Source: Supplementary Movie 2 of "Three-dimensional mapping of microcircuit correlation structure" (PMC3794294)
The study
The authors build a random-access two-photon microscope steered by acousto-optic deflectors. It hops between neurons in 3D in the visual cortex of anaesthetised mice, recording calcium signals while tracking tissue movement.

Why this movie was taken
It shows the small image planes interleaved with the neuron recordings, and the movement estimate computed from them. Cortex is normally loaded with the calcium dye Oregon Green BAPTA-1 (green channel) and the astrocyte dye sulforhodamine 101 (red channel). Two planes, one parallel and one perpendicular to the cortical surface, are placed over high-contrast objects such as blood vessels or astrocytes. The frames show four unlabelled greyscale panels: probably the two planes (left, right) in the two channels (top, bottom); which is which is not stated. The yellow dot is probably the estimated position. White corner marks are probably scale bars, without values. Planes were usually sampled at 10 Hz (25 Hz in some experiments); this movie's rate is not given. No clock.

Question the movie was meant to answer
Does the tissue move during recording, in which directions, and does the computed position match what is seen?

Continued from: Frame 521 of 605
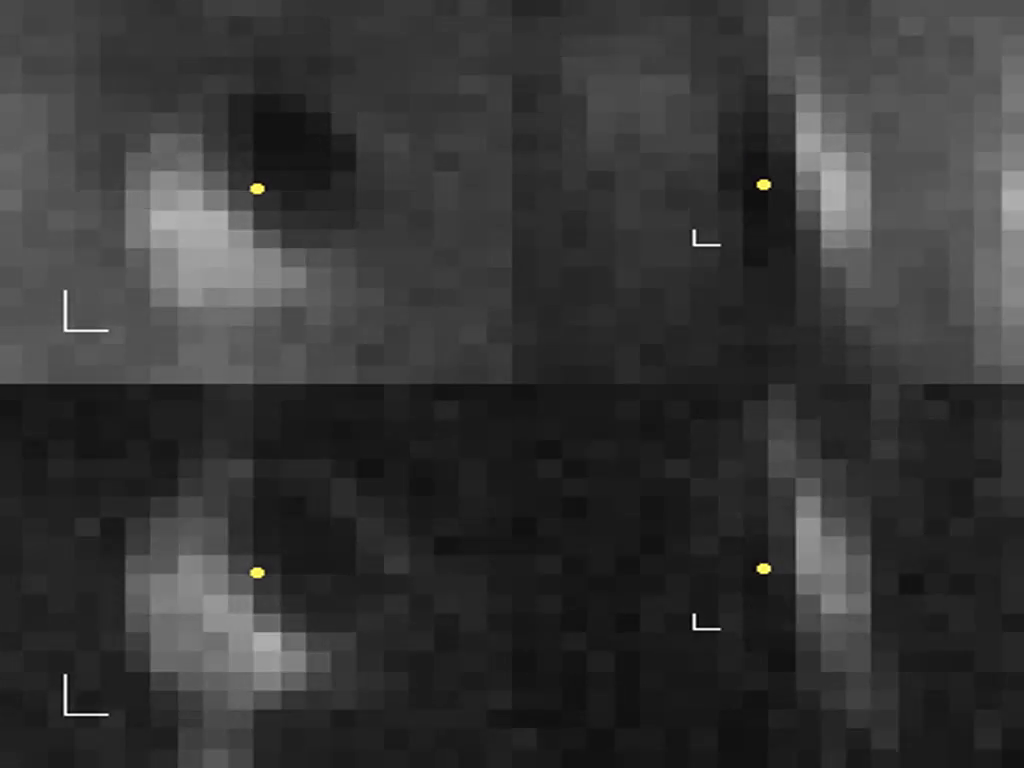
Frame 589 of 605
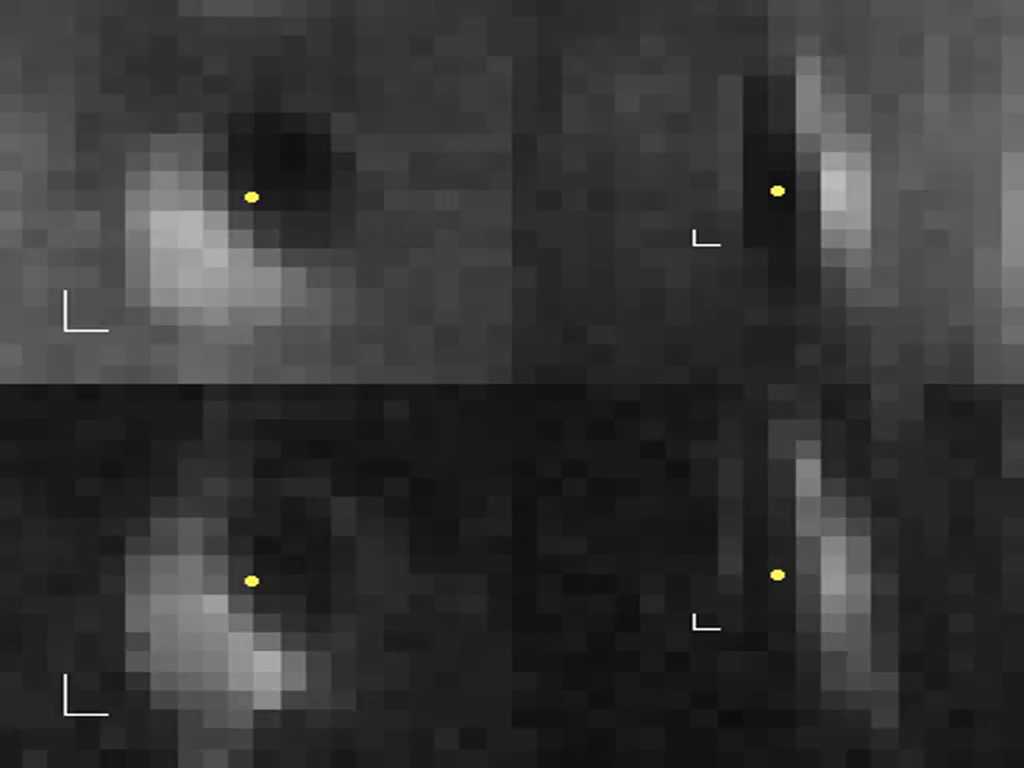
The cortex makes a series of slow swings that carry it gradually outward. It recoils slightly, moves out, recoils again and pauses, goes out further by about frame 569, returns part of the way, and ends at its furthest outward point of the interval. At the end, in the left plane, the lumen's upper margin, the presumed astrocyte's lower margin and bright end spot, and the faint far rim have all descended, by about an eighth of the lumen's height from the start. In the right plane, the lumen's two edges and the astrocyte's inner edge have shifted toward the cell's side. The vessel does not widen, so bulk displacement still fits better than dilation. The tissue has again begun to drift outward after a recoil, as in the earlier cycles, with smaller swings on top whose cause is unmeasured.

The estimate follows the sideways reversals and final shift. Along the vessel, the tissue sinks slightly and then comes part of the way back up, while the estimate climbs and then descends. The two again run opposite, though the movement here is small.

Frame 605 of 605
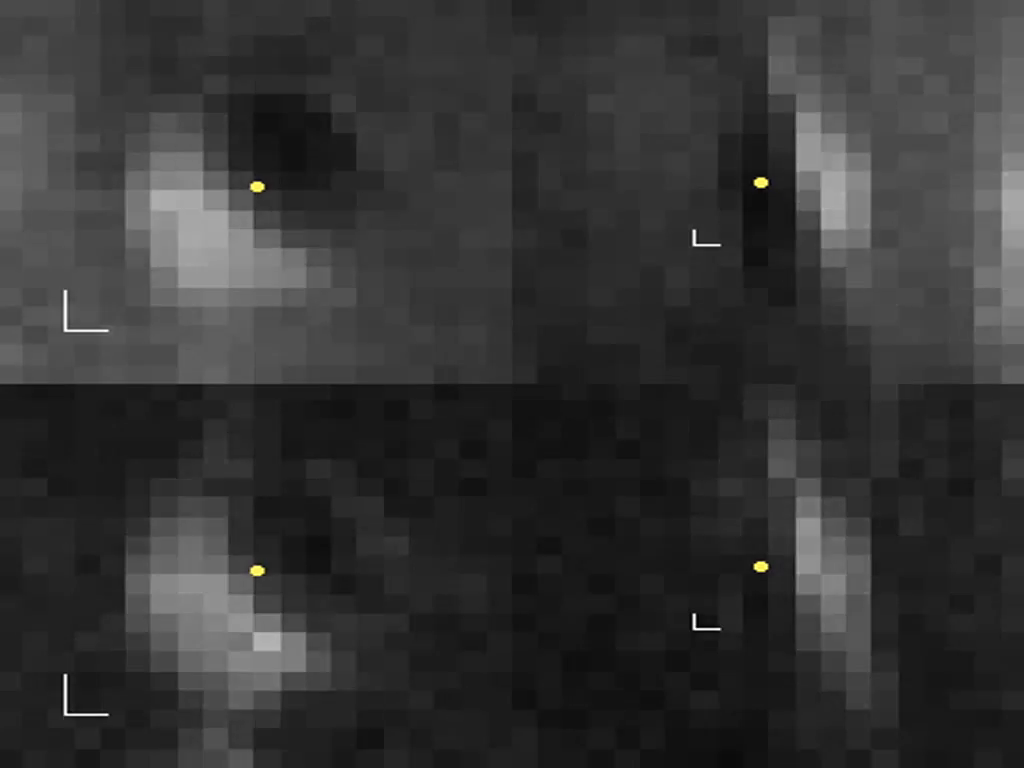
The cortex reverses its last outward shift: it recoils slightly, slips back to its displaced position, then recoils quickly within the last five frames. In the left plane, the vessel lumen, the presumed astrocyte's lower margin and its bright end spot all rise by about a fifth of the lumen's height. In the right plane, the astrocyte's upper part slides toward the lumen and the second bright structure comes further into view. Shared movement again supports bulk displacement over constriction. Unlike the three large recoils, this one starts from a modest offset and shows no depth jump before the movie ends, so it may be one of the smaller swings.

The estimate follows each sideways reversal. It also ends higher along the vessel, while the astrocyte hardly moves on that axis, so this short stretch neither supports nor refutes a reversed plotting direction.

Overall, the tissue shifts across the vessel by up to about half the lumen's height and, briefly, in depth. The computed position matches in timing and direction across the vessel; along it, the timing matches but the plotted direction is mostly opposite.

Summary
In this soft, perfused cortex, a presumed astrocyte hugs a small vessel whose lumen excludes the dyes. They move together, so they report tissue displacement. There is no clock, so times are frame numbers.

The motion is a loosely repeating cycle. The tissue works its way outward, toward the astrocyte's side of the vessel, with smaller swings on top, then recoils within about ten to fifteen frames. Recoils start near frames 53, 245 and 461, about 190 and 215 frames apart. Each ends with the same sequence: a brief sideways kick and a jump along the vessel in the right plane (57, 253, 469), which loses half its size in about 20 frames. After the third, the tissue recoils a little further (495), drifts out again, and is partly back at 605.

At the study's usual 10 or 25 planes per second, a cycle would last roughly 20 or 8 seconds. That is too slow for single ordinary breaths of an anaesthetised mouse (up to 3 Hz in PMC10911610), unless the movie skips samples.

The right plane's sideways motion combines both left-plane directions, so it probably cuts diagonally through astrocyte and vessel, with its vertical axis as depth.

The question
Largely answered. The tissue moves in both directions of the left plane, by up to about half the lumen's height, and briefly in depth by a comparable distance if the corner marks have equal values. A change of slice in the left plane at each depth jump supports this.

The estimate follows every sideways shift, reversal and hold very closely. Its plotted size differs: in the right plane it travels about twice as far as the tissue sideways. Along the vessel, its size and timing fit but its direction is opposite to the tissue through most of the movie, including all three jumps. A reversed plotting axis explains this most simply; a sign error in the estimate would look the same. Distances in micrometres cannot be read here.

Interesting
First, slow outward drift ends in fast release, three times alike. This could be sighs or other large breaths, muscle twitches, or tissue slipping after slow swelling. The pattern is clear, but its cause is a guess. Slow vessel rhythms near 0.1 Hz (PMC12285523) have a similar period, but would not by themselves explain the kick. Simultaneous respiration, heartbeat and muscle recordings would test it.

Second, the tissue around the vessel brightens in brief bursts of about 10–15% in both planes together (39, 113, 151, 329), mostly in the probable Oregon Green channel, with little change in the astrocyte and little link to motion. This is probably synchronous neuropil calcium; Oregon Green neuropil signals are coherent over at least 200 micrometres in mouse visual cortex (PMC5519560). A rounded patch across the vessel flashes on its own (109, 239, 371, 521) and is probably a neuron. By contrast, a bright structure above the vessel appears and disappears almost entirely through motion. Confidence is moderate; motion-corrected volume imaging beside a calcium-insensitive label would test it.

Third, a faint rim in the probable sulforhodamine channel follows the vessel's far side (259, 467) and is clearest after the depth jumps. Endfeet may surround the vessel. A high-resolution stack with labelled plasma and aquaporin-4 staining would test this.

